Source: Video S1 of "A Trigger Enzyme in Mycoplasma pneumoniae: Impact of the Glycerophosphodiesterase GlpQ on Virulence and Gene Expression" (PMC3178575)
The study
The authors examine two predicted glycerophosphodiesterases of the lung bacterium M. pneumoniae, GlpQ and MPN566. They use transposon mutants of each gene and compare them with the wild type in growth, movement, hydrogen peroxide production, toxicity to host cells and gene expression.

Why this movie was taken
It is the wild-type (strain M129) reference for gliding; companion videos show the glpQ and mpn566 mutants. Cells were dispersed through a syringe and inoculated into glass-bottom dishes in modified Hayflick medium with 3% gelatine, then filmed at 37°C. Single panel, greyscale light microscopy, no fluorescent marker stated. Images were taken every 2 s for 2 min; the file repeats some frames and no clock is printed. The numbered coloured lines (1 to 6) are tracks of six individual cells, added by the authors; the colours only tell the cells apart. Scale bar 5 µm.

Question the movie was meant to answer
Do individual wild-type cells move over the surface, and if so how fast and along what kind of paths?

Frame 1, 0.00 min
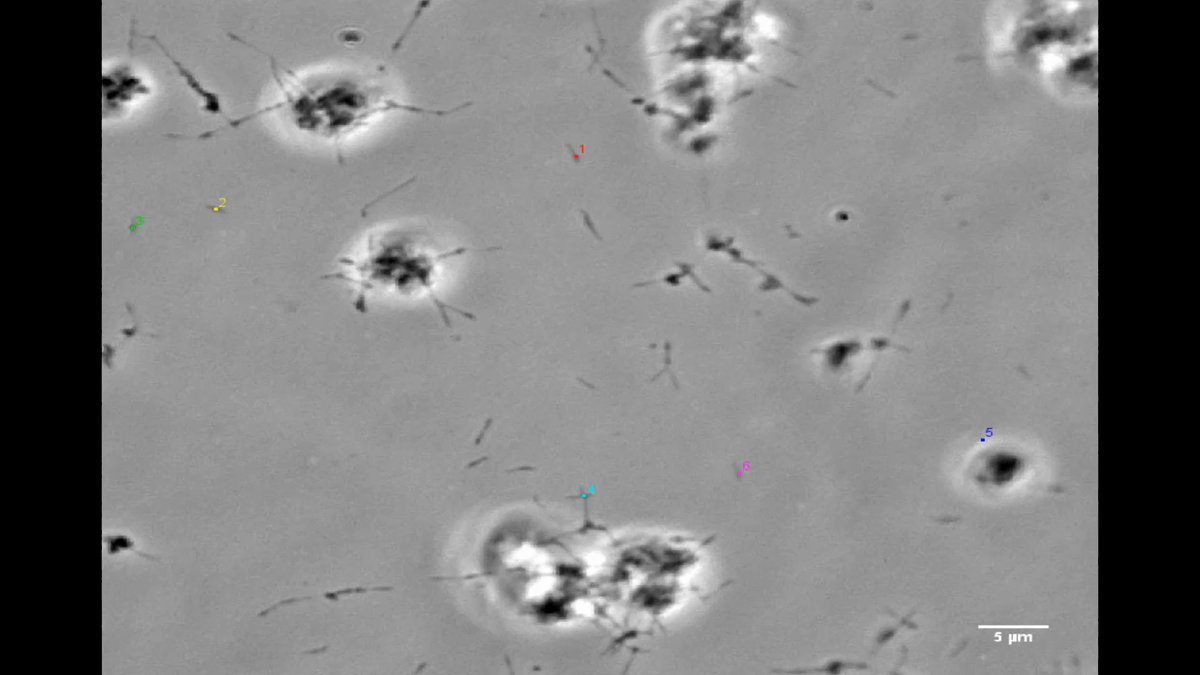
Mycoplasma pneumoniae is a wall-less bacterium that normally lives on airway epithelium. Each slender cell carries an attachment organelle at one pole, where the adhesin P1 and its partner proteins bind sialylated glycans. From other work, serum glycoproteins coating the glass can supply these ligands, and cells glide with the organelle leading, without flagella or pili, probably through repeated cycles of binding, pulling and release. Typical speeds are a few tenths of a micrometre per second, reaching about 1 µm/s. The wild type sets the baseline for asking whether losing GlpQ or MPN566 alters this movement. GlpQ is the more obvious candidate for a metabolic link, since glycerophosphodiesterases release glycerol-3-phosphate, whose oxidation yields hydrogen peroxide.

At the start, the population is a mix of separate cells and clumps. Thin single cells, roughly 1–3 µm long, lie in focus and point in many directions, as expected for attached cells with no shared heading. Syringing left thick, haloed aggregates, with filaments and short chains projecting from their edges; these cells are probably held by neighbours as well as by glass. Cells 1, 2, 3 and 6 lie in open space, whereas 4 sits on a branched projection from a large aggregate and 5 borders a clump. Each track is still a point, so neither motility nor the leading pole can be judged yet.

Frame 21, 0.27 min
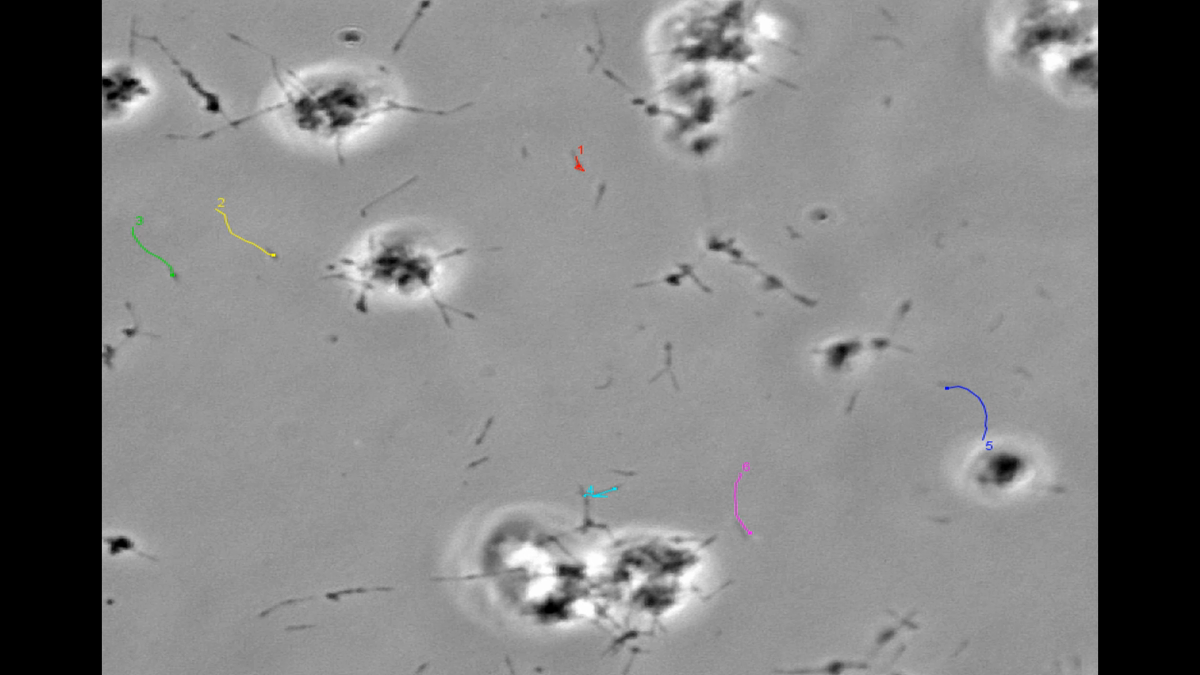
Single wild-type cells are gliding. Cells 2, 3, 5 and 6 have each covered roughly 4.5–5.5 µm, about 0.3–0.35 µm/s on average, close to the 0.33 µm/s reported for this strain on serum-coated glass [PMC8498583]. Their headings differ, with 5 going opposite to 6, while the large aggregates stay put, so fluid flow or stage drift cannot explain this. Cells 5 and 6 follow arcs and cells 2 and 3 waver gently, which suits cells pulled by one polar organelle whose heading drifts; the leading pole is still not resolved.

Cell 1 shifts less than 1 µm. Cell 4 first lies across the tip of the branched projection like a side arm, then slides off it after about 0.2 min, leaving the projection standing, so it was probably only touching. Its track hops forward and back while two bodies overlap there, so that hop may be a following error. As cell 4 leaves, an untracked rod glides in from beside the aggregate, meets the projection's tip and appears to swing into line with it. Cell 5 left its clump readily too. Several other cells glide, and one rod moves away from a small clump. Most aggregated cells hold position, probably because attached neighbours pull against each other.

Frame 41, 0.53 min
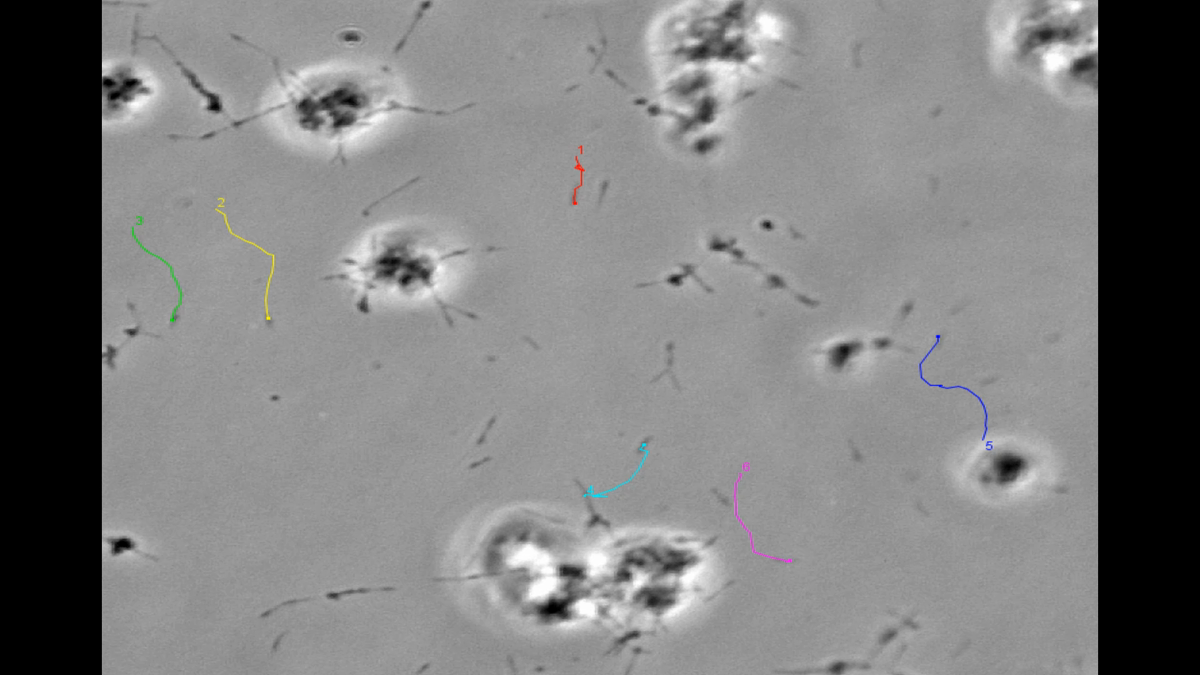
Single cells keep gliding, but each now switches between slow and fast spells on its own. Cell 1, nearly stalled until about 0.36 min, then travels roughly 2.5 µm, and cell 4 leaves its slow start on a smooth arc of about 4 µm. Their early lag was therefore temporary, not a lasting defect. Cell 6 covers about 4 µm and then almost stops after about 0.43 min while the others continue, so its halt is probably a local change in grip or ligand supply. Cells 2, 3 and 5 still average about 0.2–0.35 µm/s.

Steering varies too. Cell 2 turns almost at right angles with no visible obstacle, probably because its attachment organelle rebound off-axis. Cell 5 bends one way, then the other, veering off close to a small clump's filament. The branched projection near 4's start tilts while its aggregate stays put, just after the untracked rod lined up with its tip; that newcomer is probably pulling, which suggests that tethered cells keep exerting force.

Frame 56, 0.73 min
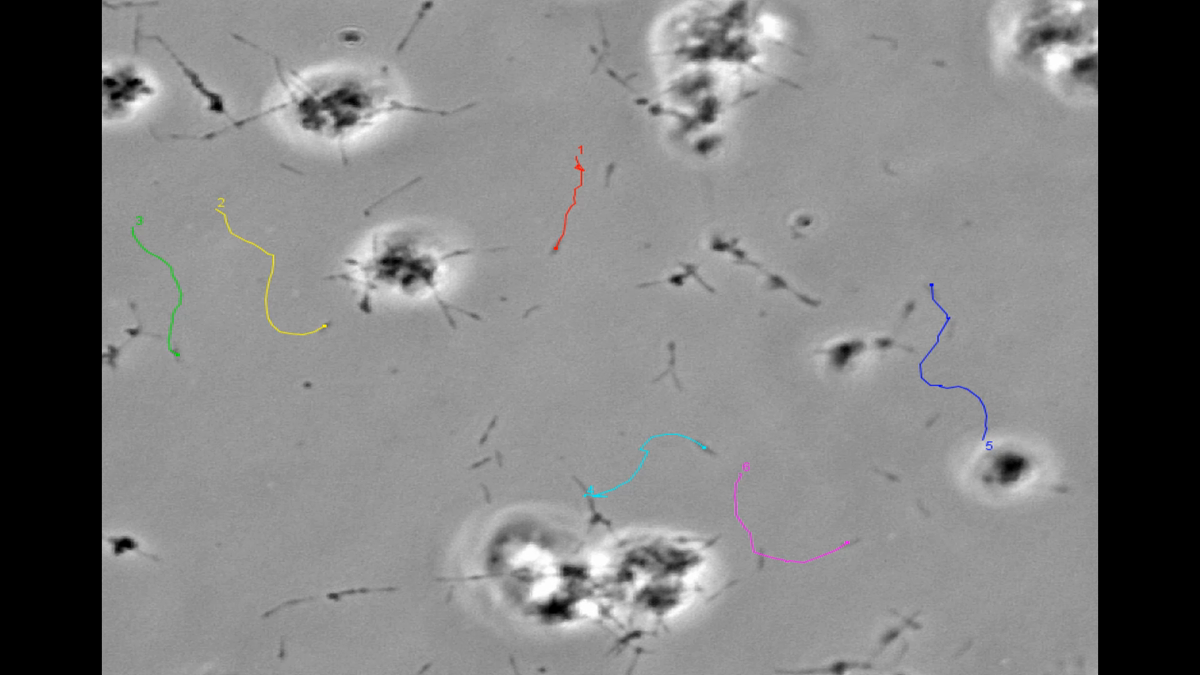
The wild-type gliding machinery restarts readily after a halt. Cell 6, nearly stopped before, resumes by about 0.6 min and covers roughly 4.5 µm, close to 0.4 µm/s, so its stall was temporary. Cell 5 pauses from about 0.57 to 0.67 min, then turns sharply and runs at about 0.5 µm/s; perhaps its adhesins released and rebound in a new direction. Cells 2 and 4 average just over 0.35 µm/s along curves, cell 1 about 0.3, and cell 3 slows to nearer 0.2.

Cell 4's body lies along its path, fitting a pull from one end, though the organelle itself is unresolved. An untracked cell in open space advances about 2 µm, roughly its own length, while its long axis swings through nearly a right angle: the front turns first, the body bends, and the rear follows round. This is how a flexible, wall-less body can follow a reoriented tip.

Two slender cells now move outward from the large aggregate's rim near 4's start. They probably detached or had been gliding along its edge, so aggregates may keep supplying single gliders.

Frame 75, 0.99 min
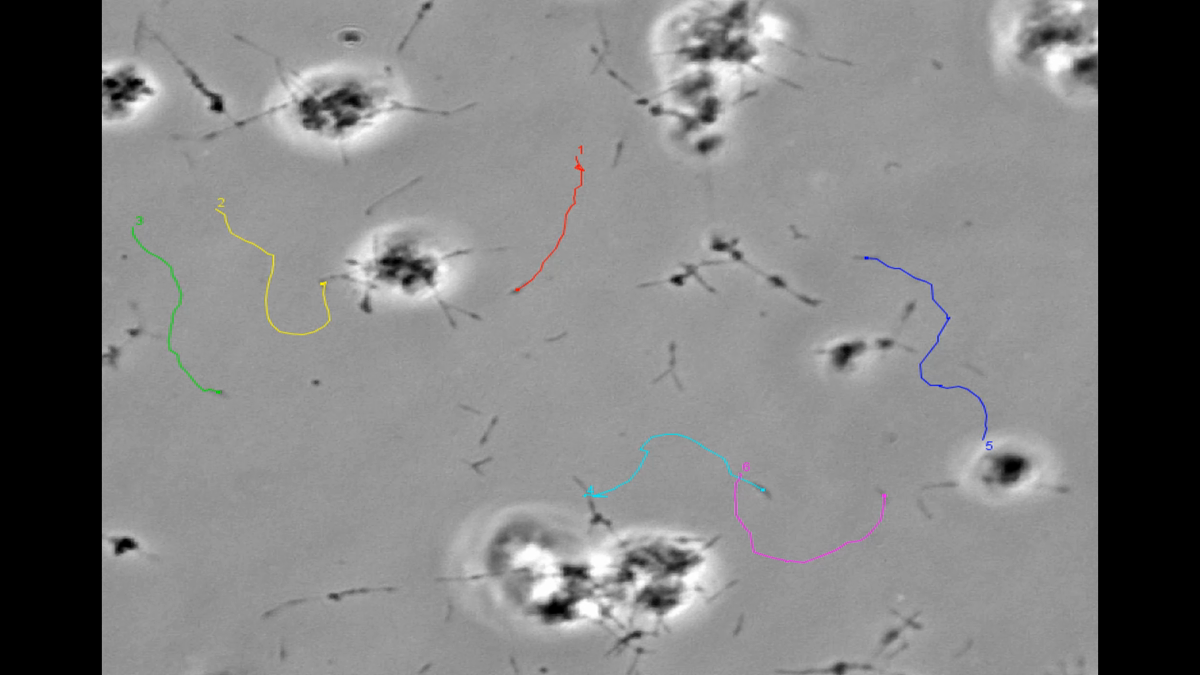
Gliding continues in all six cells for most of this interval. Cells 3, 4, 5 and 6 cover roughly 4.5–5.5 µm, about 0.3–0.4 µm/s, and cell 1 holds near 0.3, so it has fully recovered from its slow start. Cell 6 keeps bending the same way and has nearly completed a U-turn in open space. The attachment organelle probably sits or pulls slightly off-axis, turning the cell without any outside cue.

Cell 2 also completes a U-turn and runs up to the tip of a filament of the neighbouring aggregate, where it almost stops from about 0.91 min. The filament's tip bends to meet it, so the two are in contact and may be binding, though earlier stalls occurred without neighbours. Two untracked rods meanwhile glide up to the clump where cell 5 started: the first slips in at its edge and is lost from view by about 0.97 min, and the second ends with one pole at the edge. Clumps may therefore gain cells as well as release them, adding to my earlier idea that they supply gliders.

Cell 4 crosses cell 6's starting point without turning along its old path, so this encounter gives no sign of trail-following.

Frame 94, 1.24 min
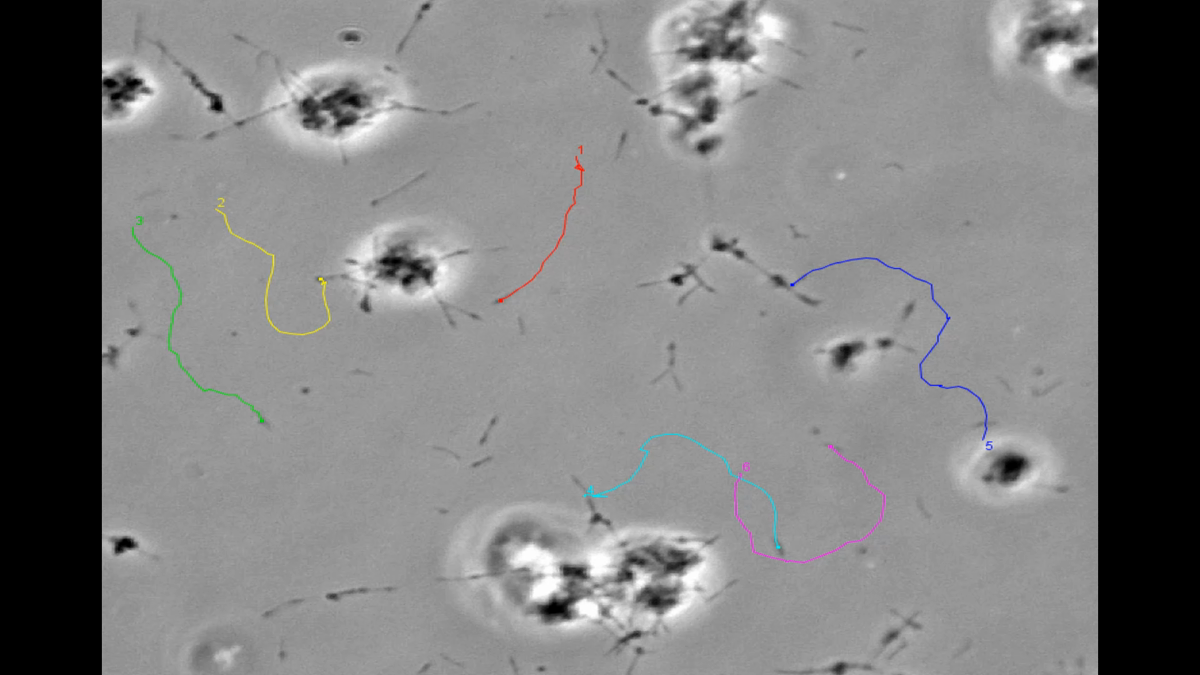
Wild-type gliding persists in four of the six cells, and the differences still lie in the individual cell. Cells 5 and 6 travel a little under 5 µm (just over 0.3 µm/s), cell 4 about 4 µm and cell 3 about 3.5 µm. Cell 1 nearly halts from about 1.05 min in open space. Cell 2 has now barely moved for some 20 s and lies end to end with the filament, as if extending it. Cell 1's first stall lasted as long without a neighbour, so contact need not explain cell 2's.

Cell 6 keeps turning in one sense and cell 4 curves in the opposite sense, so no shared handedness is evident; an off-axis pull would have to differ from cell to cell. Cell 5 arcs into a stationary chain without visibly slowing and reaches it by 1.24 min; whether it binds is unclear.

At cell 5's original clump, the docked rod slides further in and is hidden by about 1.1 min. A rod comes out on another side while the docked one is still entering, so they are different cells. It is probably the earlier visitor, which would have passed about 4 µm through or under the clump in some 10 s, near free-gliding speed.

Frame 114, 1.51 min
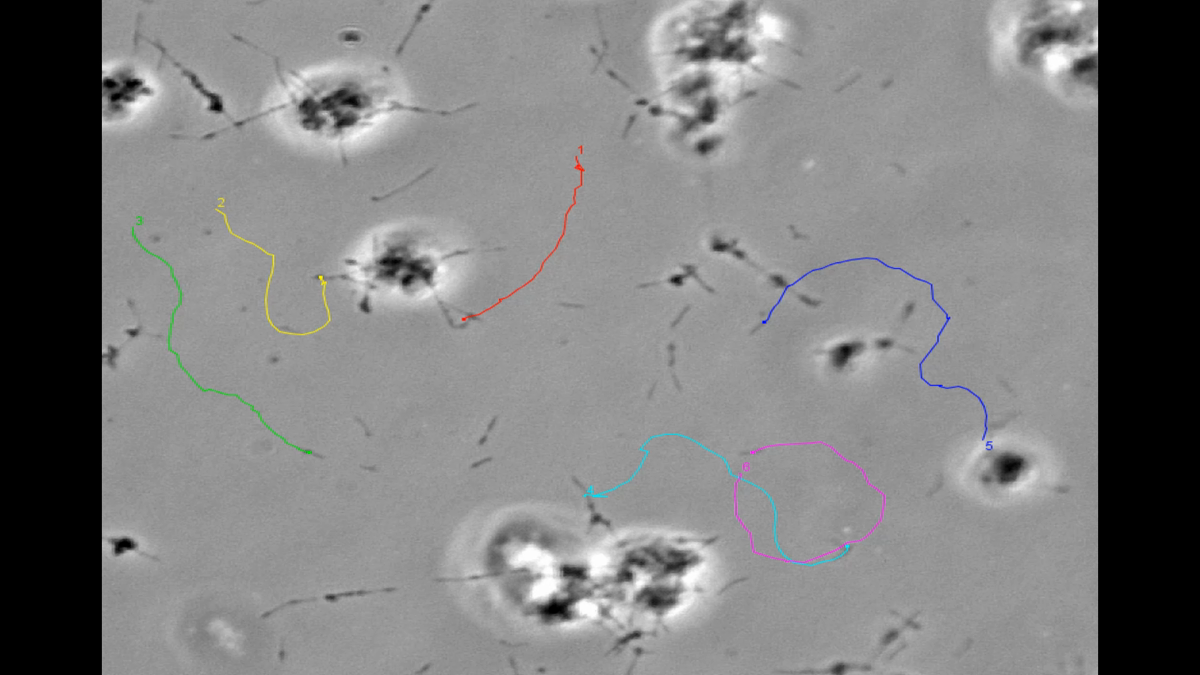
Wild-type cells keep gliding, and this interval shows that contact with other cells need not trap them. Cell 5 stalls against the stationary chain until about 1.33 min, then turns by roughly 30°, crosses it and glides about 3 µm beyond, leaving the chain in place. Any adhesion was therefore brief; its organelle probably rebound glass on the far side. Cell 1 restarts from its open-space halt and covers nearly 3 µm, reaching a filament tip of the aggregate at whose opposite edge cell 2 has stayed for over half a minute, in line with another filament. Cell 2's stop is now the longest, so a firmer hold is plausible but unproven.

Cell 6 nearly closes a loop, slowing from about 1.37 min, while cell 3 holds near 0.25 µm/s. Cell 4, at about 0.35 µm/s, reverses its turning sense, so any off-axis pull can switch within one cell. It also runs a few micrometres near cell 6's old path. That may be coincidence, but it leaves my doubt about trail-following less secure.

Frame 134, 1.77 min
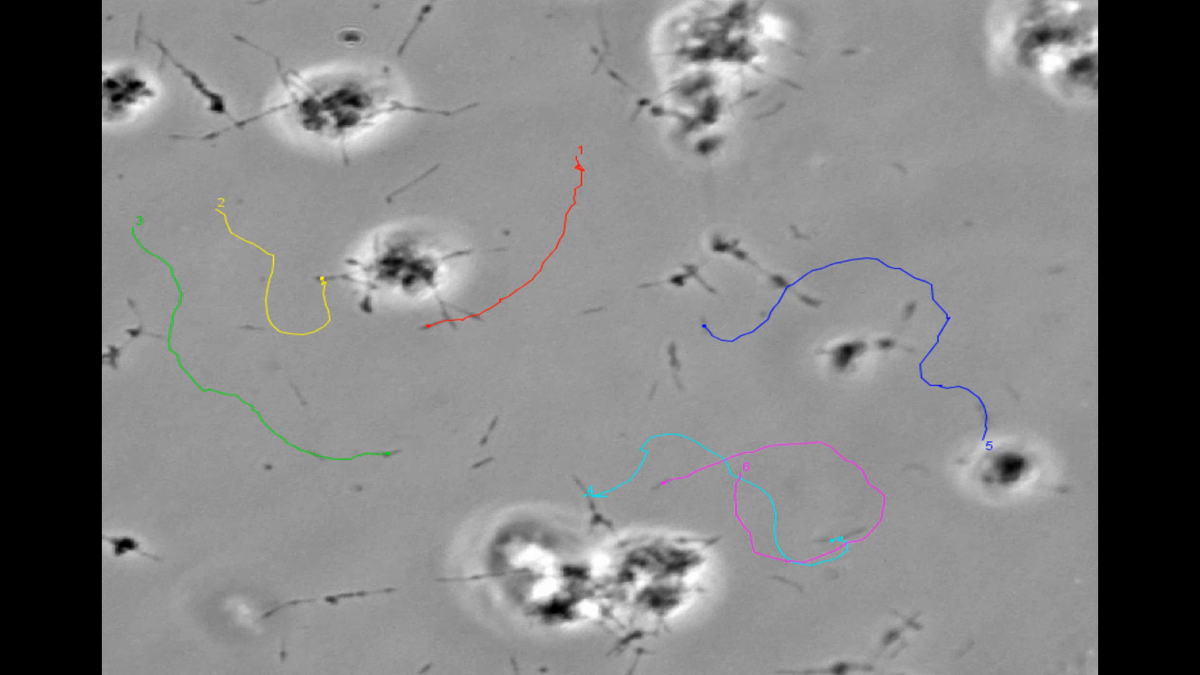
Wild-type cells keep gliding, and contact again slows them unpredictably without trapping them. Cell 1 lingers at the aggregate's filament tip, then passes it and gains about 2.5 µm, whereas cell 2 stays put in line with another filament of the same aggregate, now for over 50 s. Differences in grip between individual cells therefore seem more likely than a general arrest by touch.

Cell 6 leaves its loop and runs almost straight for nearly 7 µm at over 0.4 µm/s, so its steady turning was not a fixed property; an off-axis pull, if responsible, can relax. It crosses cell 4's old path without following it, which again argues against trail-following. Cell 3 speeds up to nearly 0.4 µm/s. Cell 5 covers about 5 µm, but slows as it curves round after 1.64 min.

Cell 4's track almost stalls and then doubles back about 1 µm, but two rods now lie end to end there. The darker one is ahead, on cell 4's heading; a fainter one lies behind it, and the tracked point sits near their junction. The second is probably another cell that has come alongside, so the doubling back need not be a reversal by cell 4. A pair separating after division would look similar, but a single cell of ordinary length arrived.

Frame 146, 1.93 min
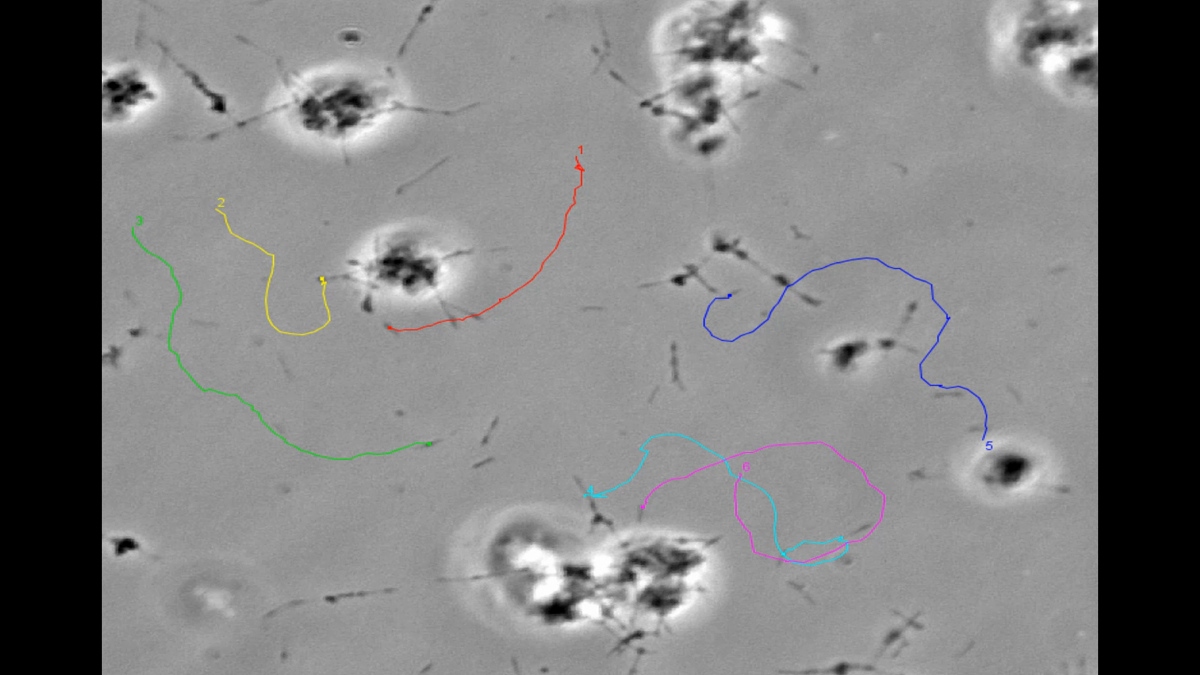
Wild-type gliding continues in five tracks over these last 10 s or so, with changes of heading in most. The two rods at cell 4's turning point part. Its track goes with the fainter one, which glides about 3.5 µm back toward the earlier arc, advancing steadily until about 1.88 min and then slowing. The darker rod stays near the turning point, still pointing along cell 4's former heading. The track has therefore probably passed to a second cell, and the retrace is no good evidence that cell 4 turned round. Reverse gliding is unlikely anyway, since in other work cells always glide in the direction of the attachment organelle [PMC4923136].

Cell 5 completes a hairpin at about 0.3 µm/s, returning toward the chain it crossed. Cell 6 bends toward the large aggregate and slows, while cells 1 and 3 hold near 0.3 µm/s. Cell 2 has now been stopped for a minute at the filament's tip, but whether it is bound remains unresolved.

The wild-type baseline is therefore sustained but intermittent gliding, usually 0.2–0.4 µm/s, along individually varying curves.

